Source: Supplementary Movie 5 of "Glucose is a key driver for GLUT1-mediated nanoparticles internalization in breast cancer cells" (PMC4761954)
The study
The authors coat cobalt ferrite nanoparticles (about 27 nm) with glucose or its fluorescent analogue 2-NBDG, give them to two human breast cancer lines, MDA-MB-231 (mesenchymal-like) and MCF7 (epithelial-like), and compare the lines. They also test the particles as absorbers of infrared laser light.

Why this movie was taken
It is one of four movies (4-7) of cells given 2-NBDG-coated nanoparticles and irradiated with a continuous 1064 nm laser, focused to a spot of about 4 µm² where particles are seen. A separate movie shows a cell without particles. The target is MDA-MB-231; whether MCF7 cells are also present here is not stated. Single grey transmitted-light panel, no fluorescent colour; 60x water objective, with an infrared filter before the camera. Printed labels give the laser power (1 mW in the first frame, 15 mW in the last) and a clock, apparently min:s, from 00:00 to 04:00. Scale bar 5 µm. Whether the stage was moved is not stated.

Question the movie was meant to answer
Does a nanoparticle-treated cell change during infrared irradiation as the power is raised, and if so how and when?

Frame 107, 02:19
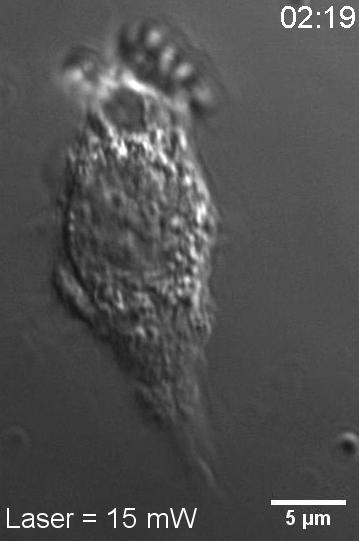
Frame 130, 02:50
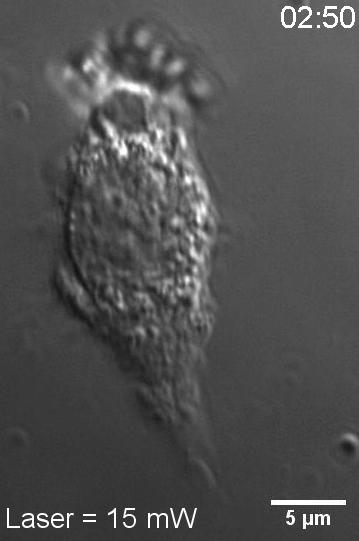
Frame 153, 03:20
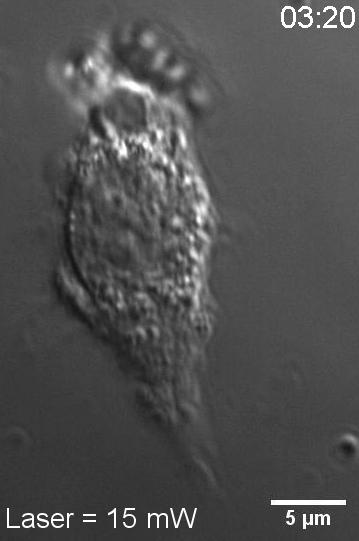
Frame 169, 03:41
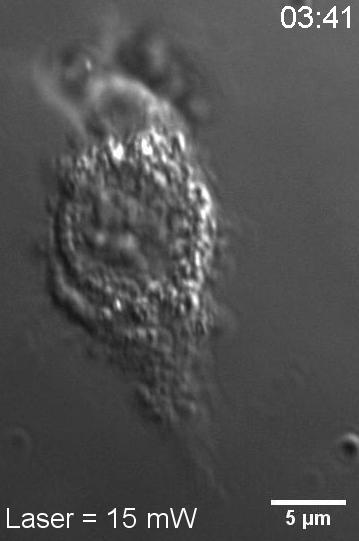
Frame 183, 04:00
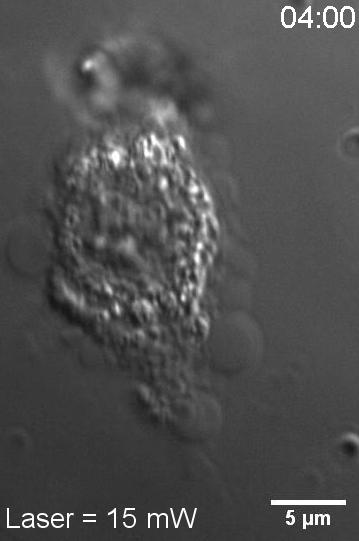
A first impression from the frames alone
Clear, granule-free blebs grow far from the irradiated end, and none visibly retracts. Seen: smooth pale bulges appear from about 03:39 on the flanks, then near the tail base. The largest reaches about 4 µm and slows after about 03:54. Known: blebs driven by myosin usually retract as cortex reassembles, often over a minute or more, while blebs after ATP loss or volume failure often do not. Inference: the pattern suggests raised pressure with cortical detachment across the cell, not local melting at the beam. Twenty seconds is too short to prove non-retraction.

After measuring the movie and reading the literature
Heated cancer cell blebs far from the laser
In one particle-loaded breast cancer cell, about three minutes after the laser label reached 15 mW, the whole cell abruptly changed and within seconds clear membrane bubbles swelled on both sides and at the tail base, but the movie ends too early to tell whether they would have shrunk back and the cause was not tested.

What is missing comes first. No actin, calcium, temperature, volume or viability was recorded, the movie stops within 22 s of the first bleb, and the pattern is present in only 1 of 4 treated laser movies opened. Cause and mechanism are therefore untested.

The blebs themselves are real. In the last 25 s, smooth, clear, granule-free domes grow from both flanks and the tail base of one irradiated cell. All six rim sites I chose to follow move outward, starting at about frames 166-173, after edges that are flat from frame 101 to 160. They lie about 9-21 µm from the clump, or 24 µm for the tail bleb using the clump's late position. The largest reaches about 4 µm; its edge slows from 0.11 to 0.07 µm/s but is still advancing.

None of the six clearly retracts, although the small lower-left bleb stalls and may slip back 0.2 µm where tracking fails. Each is watched for only 13-22 s. In this cell line, blebs typically expand within 30 s and retract within about 2 min (PMC9016622), so non-retraction means little here. The first reader's caution was right; the title's emphasis should be dropped.

The cell body, quiet for more than two minutes, changes abruptly at frame 162 (03:32): its frame-to-frame difference rises about fourfold while background does not, and stays high. Blebs follow 5-15 s later. Refocusing may contribute, because my debris test was insensitive to focus, but it cannot make growing domes. Usable debris stays within 0.8 px while the cell moves about five; one poor patch could not be registered.

Onset does not follow distance from the beam in six blebs, and heat crosses a cell in milliseconds. This favours the reader's "not local melting". Raised pressure is not shown: contraction, water entry and cortex loss all remain open, as does spontaneous blebbing.

By eye, Movies 4, 6 and 7 show process shortening, a clear swelling at a process base and local change, not rounded distal blebs. The particle-free control gains no bleb, but is one cell.

The source text mentions bubbles, contour changes and death for Movies 4-7 together. Figure 7 shows other cells; Supplementary Figure 8 was unavailable. Particle-dependent laser blebbing is already reported in nanorod-loaded cells (review PMC9325935), and blebbing through failed membrane-cytoskeleton attachment is established (PMC3513597). This is a sound observation of a known phenomenon in one cell.

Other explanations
1. Injury/oncotic blebs (ATP loss, ion and water entry, cortex loss): for, clear growing domes; against, no volume measure and seconds are fast beside the 5-25 min reported for azide. About 40%, part of the main explanation.
2. Myosin-driven blebs triggered by irradiation: for, cell body moves, tail base reorganises; expansion within 30 s and retraction by about 2 min is normal in this line. About 35%, part of the main explanation; untested.
3. Spontaneous blebbing unrelated to heat: for, this line does it and 3 of 4 treated movies do not bleb this way; against, quiet plotted edges for about 80 s and a sharp late onset. About 18%.
4. Small particles heating under each bleb: no clump-like bright bodies seen there, but 27 nm particles or small aggregates would be invisible. About 5%.
5. Heat wave from the spot: diffusion over 20 µm takes milliseconds (established physics). About 1%.
6. Focus or stage artefact making the domes: about 1%; refocusing adding to the texture change is not excluded.

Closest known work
Nearest: PMC9325935 (opened by keyword), a review reproducing Tong 2007: folate-gold-nanorod KB cells bleb with actin-GFP loss after 81.4 s of continuous-wave irradiation at 90 mW; cells without nanorods do not; membrane injury and Ca2+ influx proposed. Same: particle-dependent laser blebbing. Differs: gold, KB cells, actin measured. Tong 2007 itself not opened.
PMC9016622 (opened by keyword): MDA-MB-231 bleb spontaneously and with thrombin; expansion typically within 30 s, retraction within about 2 min. Same line; no heating.
PMC3513597 (opened by keyword): oncotic blebs when membrane leaves the cytoskeleton under intracellular pressure; cause ATP loss.
PMC5992202 (opened by keyword): photothermal death patterns; returned passages describe no blebs.
PMC4395349 (not opened, abstract): blebs from cortex breakage under osmotic stress.
Left as new: only the onset timing and distal positions in one cobalt-ferrite-loaded cell.

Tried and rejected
Circle fitting of the large bleb gave impossible radii; replaced by one-line edge tracking. Local-contrast body area rose 196 to 224 µm² but includes blebs and focus change, so it is not evidence of swelling. Debris contrast as focus control was insensitive. One debris patch could not be registered. Distance-ordered spread not found (n=6). Left-flank retraction not supported.

